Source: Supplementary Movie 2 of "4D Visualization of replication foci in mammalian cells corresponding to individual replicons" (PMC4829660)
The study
The authors image sites of DNA replication in human and mouse cells, live and fixed, with conventional and super-resolution microscopy. They count these sites and compare the counts with genome size, S-phase duration, replication fork speed and the spacing of replication origins.

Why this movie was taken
It is the live-cell part of the super-resolution imaging. It shows the nucleus of a living, replicating mouse C2C12 myoblast stably expressing GFP-PCNA. PCNA is a component of the replication machinery, so focal GFP signal marks sites of DNA synthesis. Signal is shown in grey. The two panels show the same nucleus; they are unlabelled, but the left appears to be the conventional wide-field view and the right the 3D-SIM (structured illumination) super-resolution reconstruction. The printed clock runs from 0 to 90 s over 10 frames, about 10 s apart if evenly spaced. Scale bar 5 µm.

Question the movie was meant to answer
What do PCNA-labelled replication sites look like in a living nucleus at super-resolution, and what happens to them and their signal over the recording?

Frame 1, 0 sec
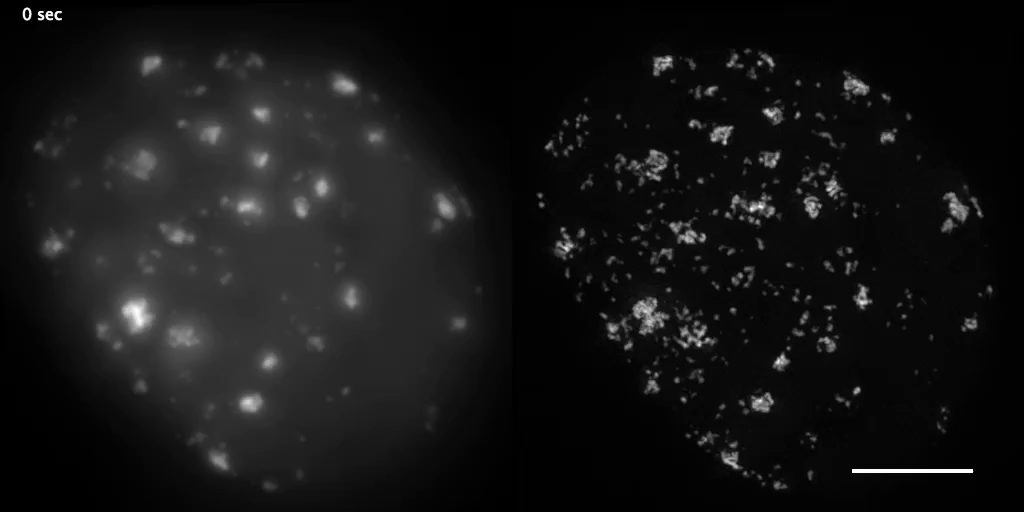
This myoblast is in S phase, copying its genome at many separate sites at once. At each fork, PCNA is loaded as a ring around DNA, where it tethers polymerases and recruits factors that process and join Okazaki fragments. Loaded GFP-PCNA therefore marks active synthesis as foci, while unloaded PCNA diffuses through the nucleoplasm and probably contributes, with out-of-focus light, to the haze in the wide-field view.

The replication sites are now unevenly distributed: about two dozen bright assemblies, roughly 1 µm or more across, lie among many small, scattered foci. Wide-field shows these assemblies as single blobs, but 3D-SIM resolves them into packed grains, short curved chains and partial rings, so each apparent focus contains several smaller sites. In mouse cells, large clustered foci typify mid-to-late S phase, when pericentromeric heterochromatin in chromocentres replicates. That is the likely stage here, though without a DNA stain it remains an inference.

The recording tests whether these sites persist, move or lose signal. Mammalian forks typically advance 1–2 kb per minute, so 90 s should cover only a few kilobases, too little to redraw the nuclear pattern. Widespread dimming would thus first suggest GFP bleaching rather than finished replication.

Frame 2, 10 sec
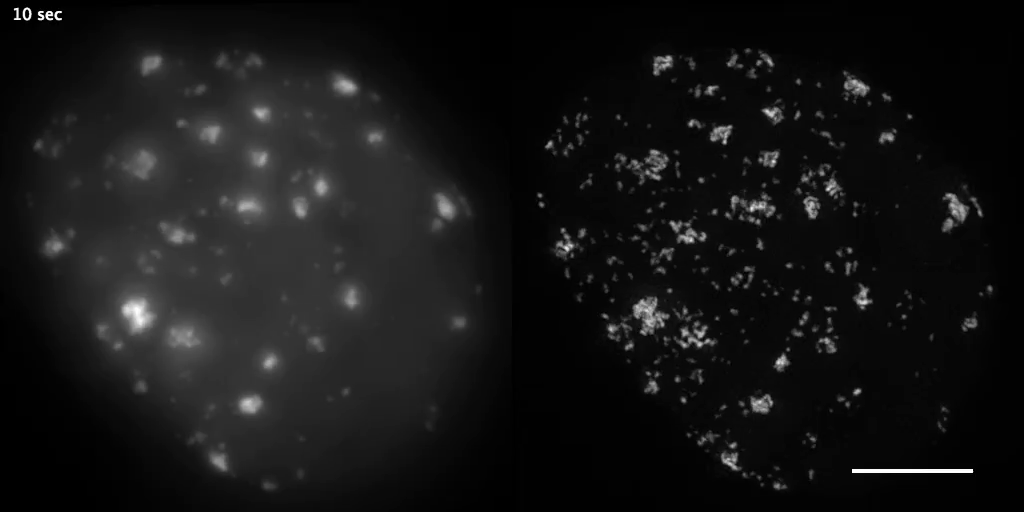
The replication sites hold their places over these 10 s: every large assembly and nearly all the small foci that can be followed are still there, in the same arrangement, with no obvious general loss of GFP-PCNA signal. This fits fork speed. At 1–2 kb per minute, each fork copies only about 170–330 bp in this time, which in packaged chromatin is a displacement below what 3D-SIM can resolve. Synthesis can therefore continue without the pattern visibly changing. In photobleaching work on other cells, PCNA at replication sites also exchanged slowly, over minutes, so stable foci are expected.

Within some assemblies, the grains differ subtly in outline and brightness. The elongated cluster near the nuclear centre, for example, has lost some contrast at its brightest core. Local chromatin jiggling, which is constrained to short distances, probably contributes, but a small focus shift or reconstruction noise could do the same, so this is not evidence of sites starting or finishing.

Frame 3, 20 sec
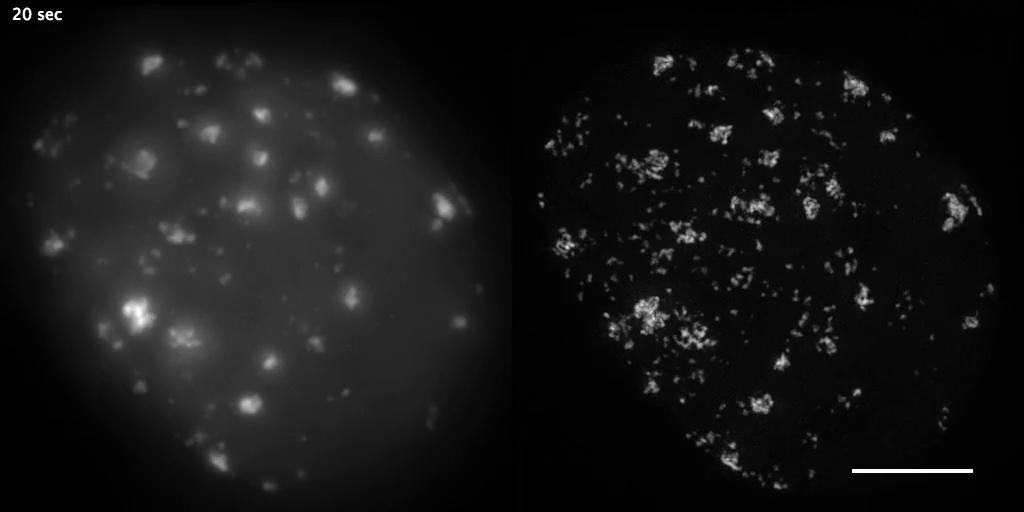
The replication sites persist through a second interval, and the grains within them keep much of their internal order. The paired clusters toward one side of the nucleus keep their chains and gaps, and the small rounded cluster beside the elongated central one keeps its arched chain, now around a slight gap. Because each 3D-SIM image is reconstructed separately, this repeatability suggests that most of the substructure is real, probably neighbouring replicons held together by the chromatin fold. Changes in individual grains remain within frame-to-frame variation.

This steadiness probably hides rapid turnover of the product. At typical speeds each fork would complete one or two Okazaki fragments of 100–200 nucleotides in 10 s, yet PCNA levels at the sites have fallen only slightly, as expected if loading and unloading balance or clamps are retained.

Most large assemblies are now about 10% dimmer in 3D-SIM than at the start and traceable small foci about 5% dimmer, while the background is still smooth. Such mild, shared dimming fits early GFP bleaching better than sites finishing, although a slight loss of focus could add to it.

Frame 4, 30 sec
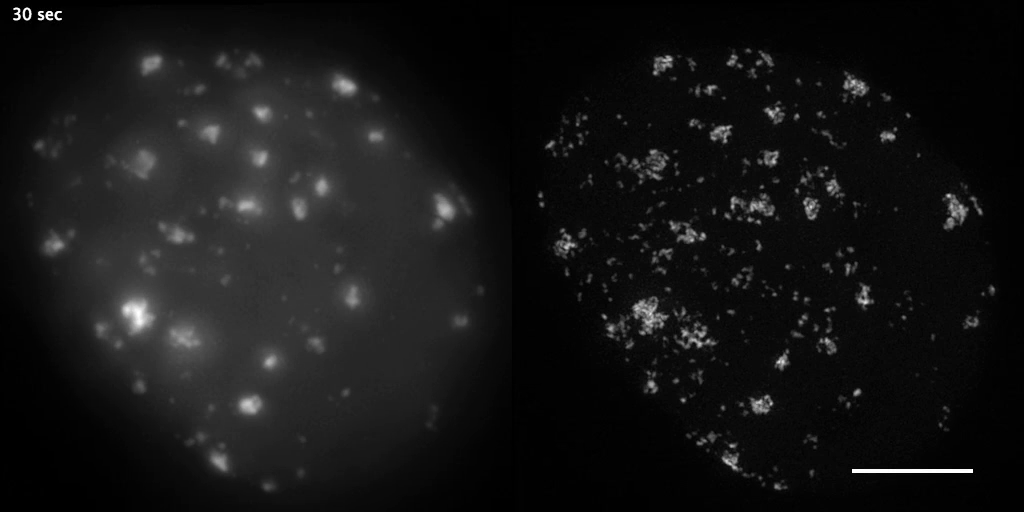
The replication sites still carry loaded PCNA after 30 s, with no large assembly disappearing or clearly forming. By now each fork has probably copied about 0.5–1 kb, only some tens of nanometres once the DNA is wrapped in nucleosomes, so forks could be moving throughout without separating visibly. The small foci also hold their arrangement: the thin, curved row of them in the upper part of the nucleus keeps its course, so the chromatin carrying them is probably held within its local domain.

GFP-PCNA signal in the 3D-SIM view falls to roughly 85% of its starting level, in large clusters and isolated foci alike, and the background becomes grainier. The loss is uneven, however. In wide-field, the large cluster at the nuclear edge with a curved line beside it stands out about 15% more than at the start, while several interior clusters have lost 10–17% of their contrast. Bleaching could supply the shared decline, since each reconstruction needs many exposures and slow PCNA exchange would replace bleached clamps only gradually. It cannot make one cluster gain on another, so a slight axial shift has probably begun too.

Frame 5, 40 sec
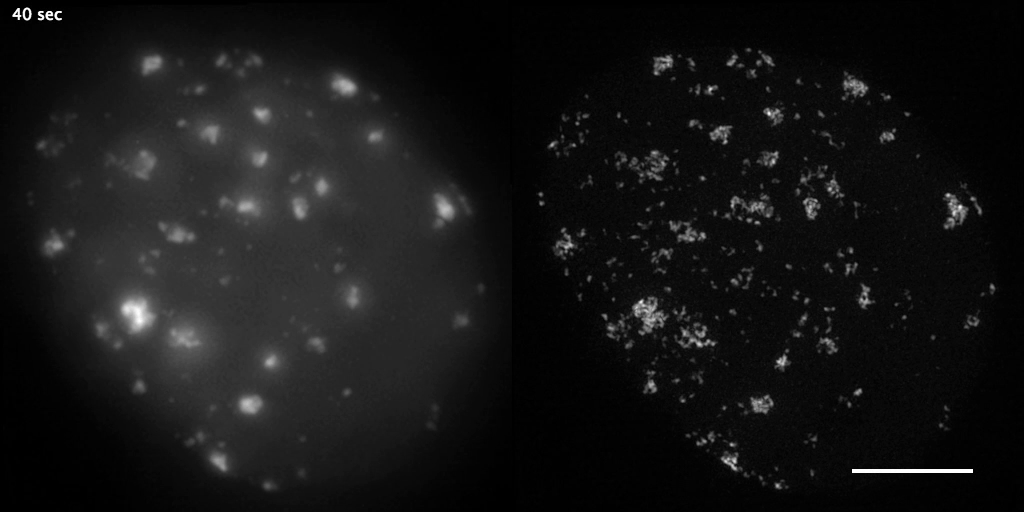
The replication machinery remains at the same sites, with large assemblies and most traceable small foci keeping their arrangement. This is expected if each site is a replicon in mid-synthesis: two forks copying roughly 100 kb at typical mammalian speeds need about half an hour or more. If sites finish independently, only about 1–2% would do so in 40 s, and well under 1% in this interval. A few completions could therefore go unseen, but they cannot explain a nucleus-wide decline.

GFP-PCNA signal in 3D-SIM continues to weaken, and the thin curved row in the upper nucleus looks fainter along an unchanged path. Bleaching would do this, because loaded clamps would stay in place while their GFP goes dark. Yet some assemblies keep nearly nine-tenths of their starting signal and others little more than half, and those that dim most also lose contrast in wide-field while clusters at the nuclear edge gain it. Uneven defocus therefore probably adds to bleaching. Grains in the paired clusters and the small foci below them vary slightly in outline, so none can be called a site starting or stopping.

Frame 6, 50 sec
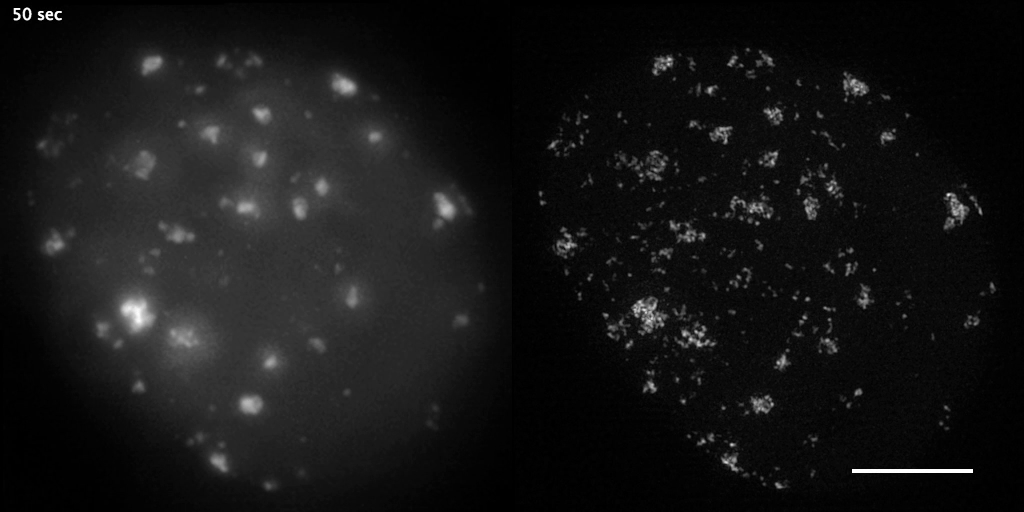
The replication sites keep their PCNA, and no large assembly is lost or clearly formed. What changes is sharpness: in wide-field, the halo widens around the lower member of the paired clusters and slightly around the elongated central cluster, and several small mid-nuclear foci dim, while the rounded cluster in the lower nucleus stays crisp. The cluster toward the upper side of the nucleus with a broad halo at the start does the reverse, its halo having shrunk by about a quarter. Clamp unloading would not produce such haloes, because free PCNA diffuses across a micrometre in well under a second and would not linger beside its site. An axial shift of nucleus or focus, blurring some clusters and sharpening others according to depth, is the likelier cause.

The matching 3D-SIM clusters remain in place with their grains packed much as before, although the background is noisier. Bleaching still fits the shared part of the decline, now about a fifth of the starting signal. The faded small foci cannot be counted as replicons that have finished.

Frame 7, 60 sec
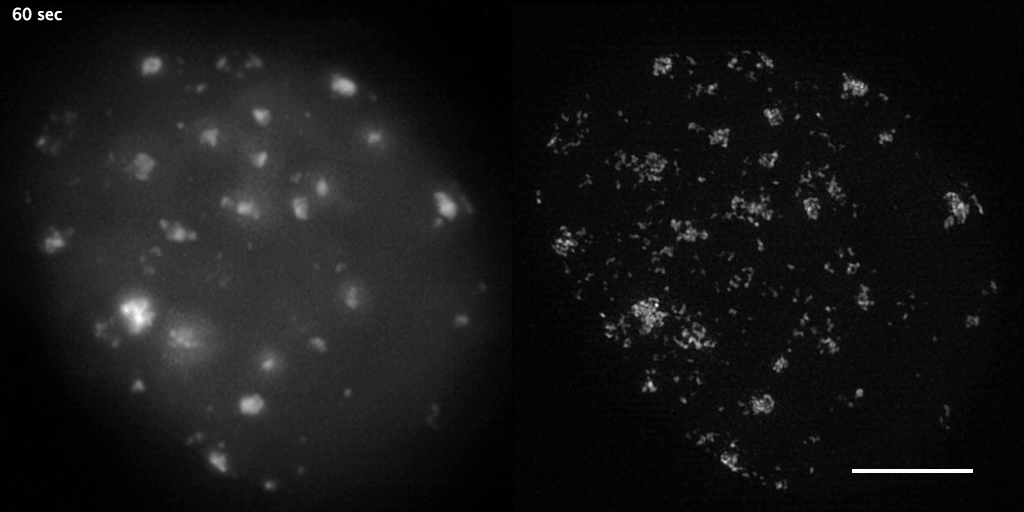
The chromatin carrying the replication sites has now visibly moved, although its PCNA pattern persists. Large assemblies sit a median of about 60 nm from their starting positions, two of them near opposite edges of the nucleus about 0.2 µm away, while the paired clusters stay within about 60 nm and none trades neighbours. Wide-field shows the same displacements, so they are not a reconstruction effect. In HeLa cells, labelled chromatin diffuses at about 8 × 10⁻⁵ µm²/s (PMC11227476), or 0.1–0.2 µm in a minute, so confined chromatin motion is enough. Several assemblies step together, however, so slight deformation of the nucleus or a shift of focus may contribute. Each fork has copied only about 1–2 kb, too little to relocate a site.

The haloes around the lower paired cluster and elongated central cluster spread further, while the rounded lower cluster stays compact, which supports axial drift over clamp unloading. Small foci lose about a fifth of their signal in this step, the largest drop so far, and drift plus GFP bleaching explains this better than replicons finishing together.

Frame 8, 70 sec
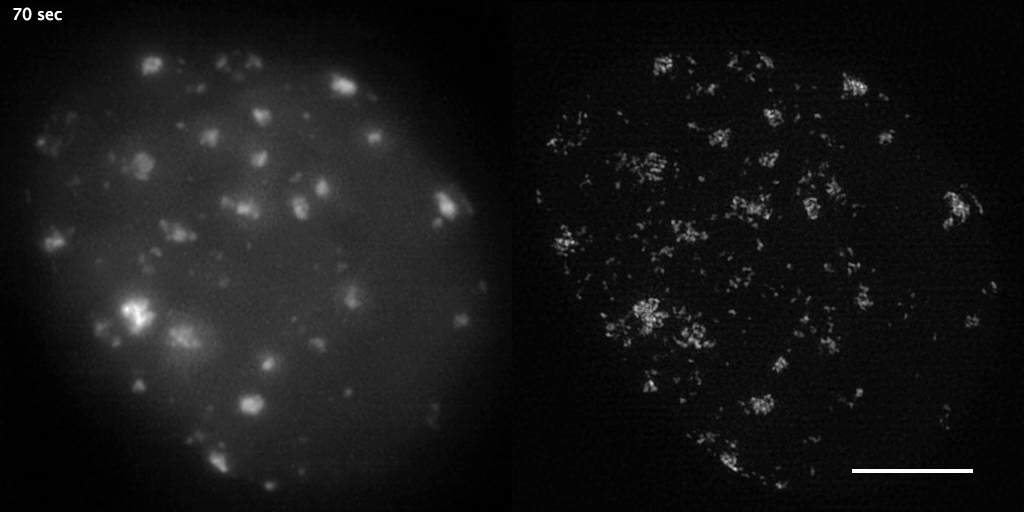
The replication sites keep their PCNA through 70 s, with every large assembly still present. PCNA does not simply fall off DNA: in other work, the ATAD5-containing clamp unloader removes it (PMC11563871), in yeast after the fragments are joined (PMC4534484). Finished replicons would therefore lose clamps site by site, and no assembly does so here. The small foci instead change in both directions, about a third fading and a quarter brightening, including one just above the paired clusters. Slight axial drift, local chromatin motion or noise would do this, on top of GFP bleaching.

The wide-field haloes do not widen further in this interval, so the drift may have slowed. The rounded cluster beside the elongated central one shows dim gaps in 3D-SIM, but they have shifted within it since 30–50 s and wide-field shows none, so it is not a convincing ring. The open group of arcs at the upper nuclear edge is firmer: its centre is empty in both views and has been since the start. The parallel bars now more evident across the upper-left cluster share the direction of faint stripes appearing in the background, so they are probably reconstruction artefact, not replicons realigning.

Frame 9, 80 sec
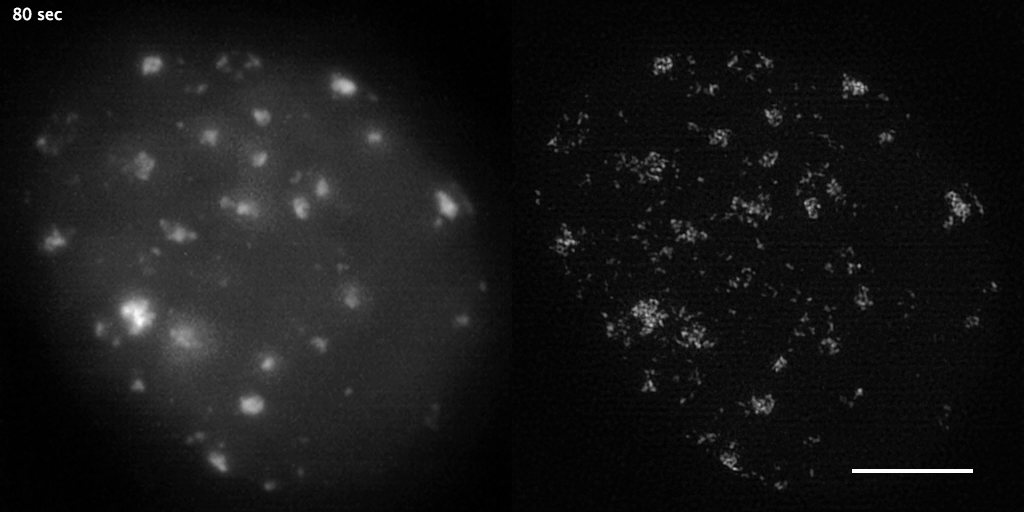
The replication sites remain loaded with PCNA, each fork having probably copied about 1.3–2.7 kb since the start. In other mammalian cells, replication spreads largely because new sites assemble beside older ones as those finish, over many minutes. No such handover is visible here: the large assemblies keep their neighbours, and no new GFP-PCNA cluster grows beside them.

The grains inside the assemblies are less certain than their positions. The parallel bars across the upper-left cluster are partly broken into irregular grains, which supports artefact over aligned replicons. The small cluster bordering the sparse part of the nucleus surrounds a tiny gap, in a ring only about 0.3 µm across. It has shown that gap in nearly every 3D-SIM image since the start, so the organization is probably real, although too small to enclose a whole chromocentre.

The wide-field halo around the lower paired cluster spreads slightly again, within the fluctuation of the last few intervals. Continued bleaching and slight defocus explain the weaker small foci better than coordinated clamp unloading.

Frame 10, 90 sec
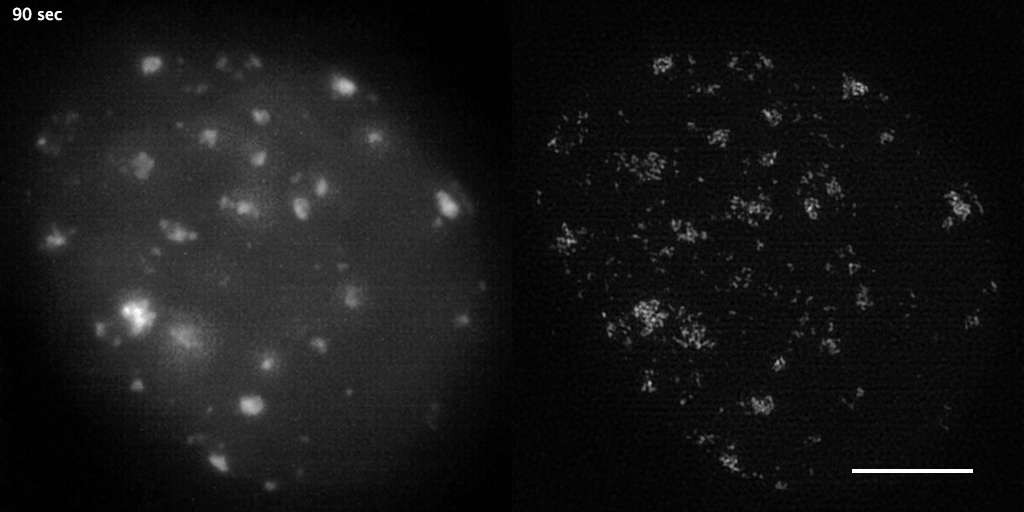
The replication sites end the recording in the same pattern: every large assembly keeps its neighbours, and none clearly appears or disappears. They have not stood still, however. Their median displacement is about 65 nm, and the assembly at one nuclear edge has moved about 0.26 µm, with nearby sites shifting the same way, so chromatin and its replication machinery move together. At typical speeds each fork has copied about 1.5–3 kb in 90 s, a few percent of a replicon, so one pattern can outlast continuous synthesis. Retained GFP-PCNA shows loaded clamps; active synthesis would need a nucleotide label to confirm.

The 3D-SIM signal is now about half its starting level, in large clusters and small foci alike. Of about 150 small foci, half still stand above the noise; a few faded far more than the rest, but as many brightened relative to it. Bleaching plus slight defocus explains the general loss better than coordinated unloading, although a few completions could be hidden in it. Within the clusters, 3D-SIM still separates many grains, probably single replicons or small groups, but faint sites lost and noise peaks gained make counts from late frames unreliable.

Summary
This myoblast copies its genome at many sites at once. PCNA clamps encircle DNA at each fork, hold polymerases and help join Okazaki fragments, so loaded GFP-PCNA forms foci. At 0 s, about two dozen large assemblies lie among many small foci, a pattern suggesting mid-to-late S phase. 3D-SIM resolves the assemblies into packed grains and short chains.

From 0 to 90 s, every large assembly keeps its neighbours, and none clearly appears or vanishes. The assemblies do move with their chromatin, by a median of about 65 nm and up to about 0.26 µm, equally in both views. At known mammalian speeds (mean 1.4 kb/min in mouse embryonic fibroblasts, PMC4791591), each fork would copy only about 1.5–3 kb, a few percent of a typical replicon, so a stable pattern is compatible with continuing synthesis. The 3D-SIM signal declines steadily from about 20 s to roughly half by 90 s. The loss is uneven: from about 30 s some clusters at the nuclear edge gain wide-field contrast while interior ones lose it, and from 50 s one halo clearly widens while another shrinks. GFP bleaching plus slight axial drift probably explains this better than coordinated clamp unloading.

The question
The movie answers this partly. Appearance is clear: at 0 and 20 s, each large wide-field focus resolves into several PCNA-labelled grains, with many separate small foci between them. Persistence is also clear for the large assemblies, which match from 0 through 50 to 90 s after allowing for small movements. The fate of individual grains is not, because their outlines change along with noise and contrast. Of about 150 small foci, about half remain above the noise at 90 s; a few fade much more than the rest and as many brighten relative to it, so the few completions expected in 90 s can be neither shown nor excluded. Bleaching, defocus and PCNA release cannot be fully separated, because wide-field brightness appears to be rescaled in each image. The movie also cannot show that each grain is one replicon, or that retained PCNA marks ongoing synthesis.

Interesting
A group of PCNA arcs at the upper nuclear edge, about 1.5 µm across, surrounds an empty centre in both views from 0 to 90 s. It may enclose a chromocentre. In C2C12 cells, PCNA lies around chromocentres as their replication begins, then inside them, then at the surface again (PMC6949026). Confidence is high for the shape and low for the cause. Labelling major satellite DNA or MeCP2 with GFP-PCNA in 3D would test this. Smaller gaps within clusters, such as the 0.3 µm one in the small cluster bordering the sparse area, are probably local folding.

A broad area toward one side of the nucleus has few foci throughout, although diffuse signal remains in wide-field. It may hold chromatin already replicated or still waiting, or the foci may lie outside this plane. The sparse area is clear, but its cause is not. Full z-stacks and nucleotide pulses early and late in S phase would tell.

A short curved line of PCNA beside the large cluster at the nuclear edge follows the boundary at 0, 50 and 70 s. It may mark replicating lamina-associated heterochromatin. Confidence is low to moderate. Co-imaging lamin B1 and labelling lamina-associated DNA would test this.

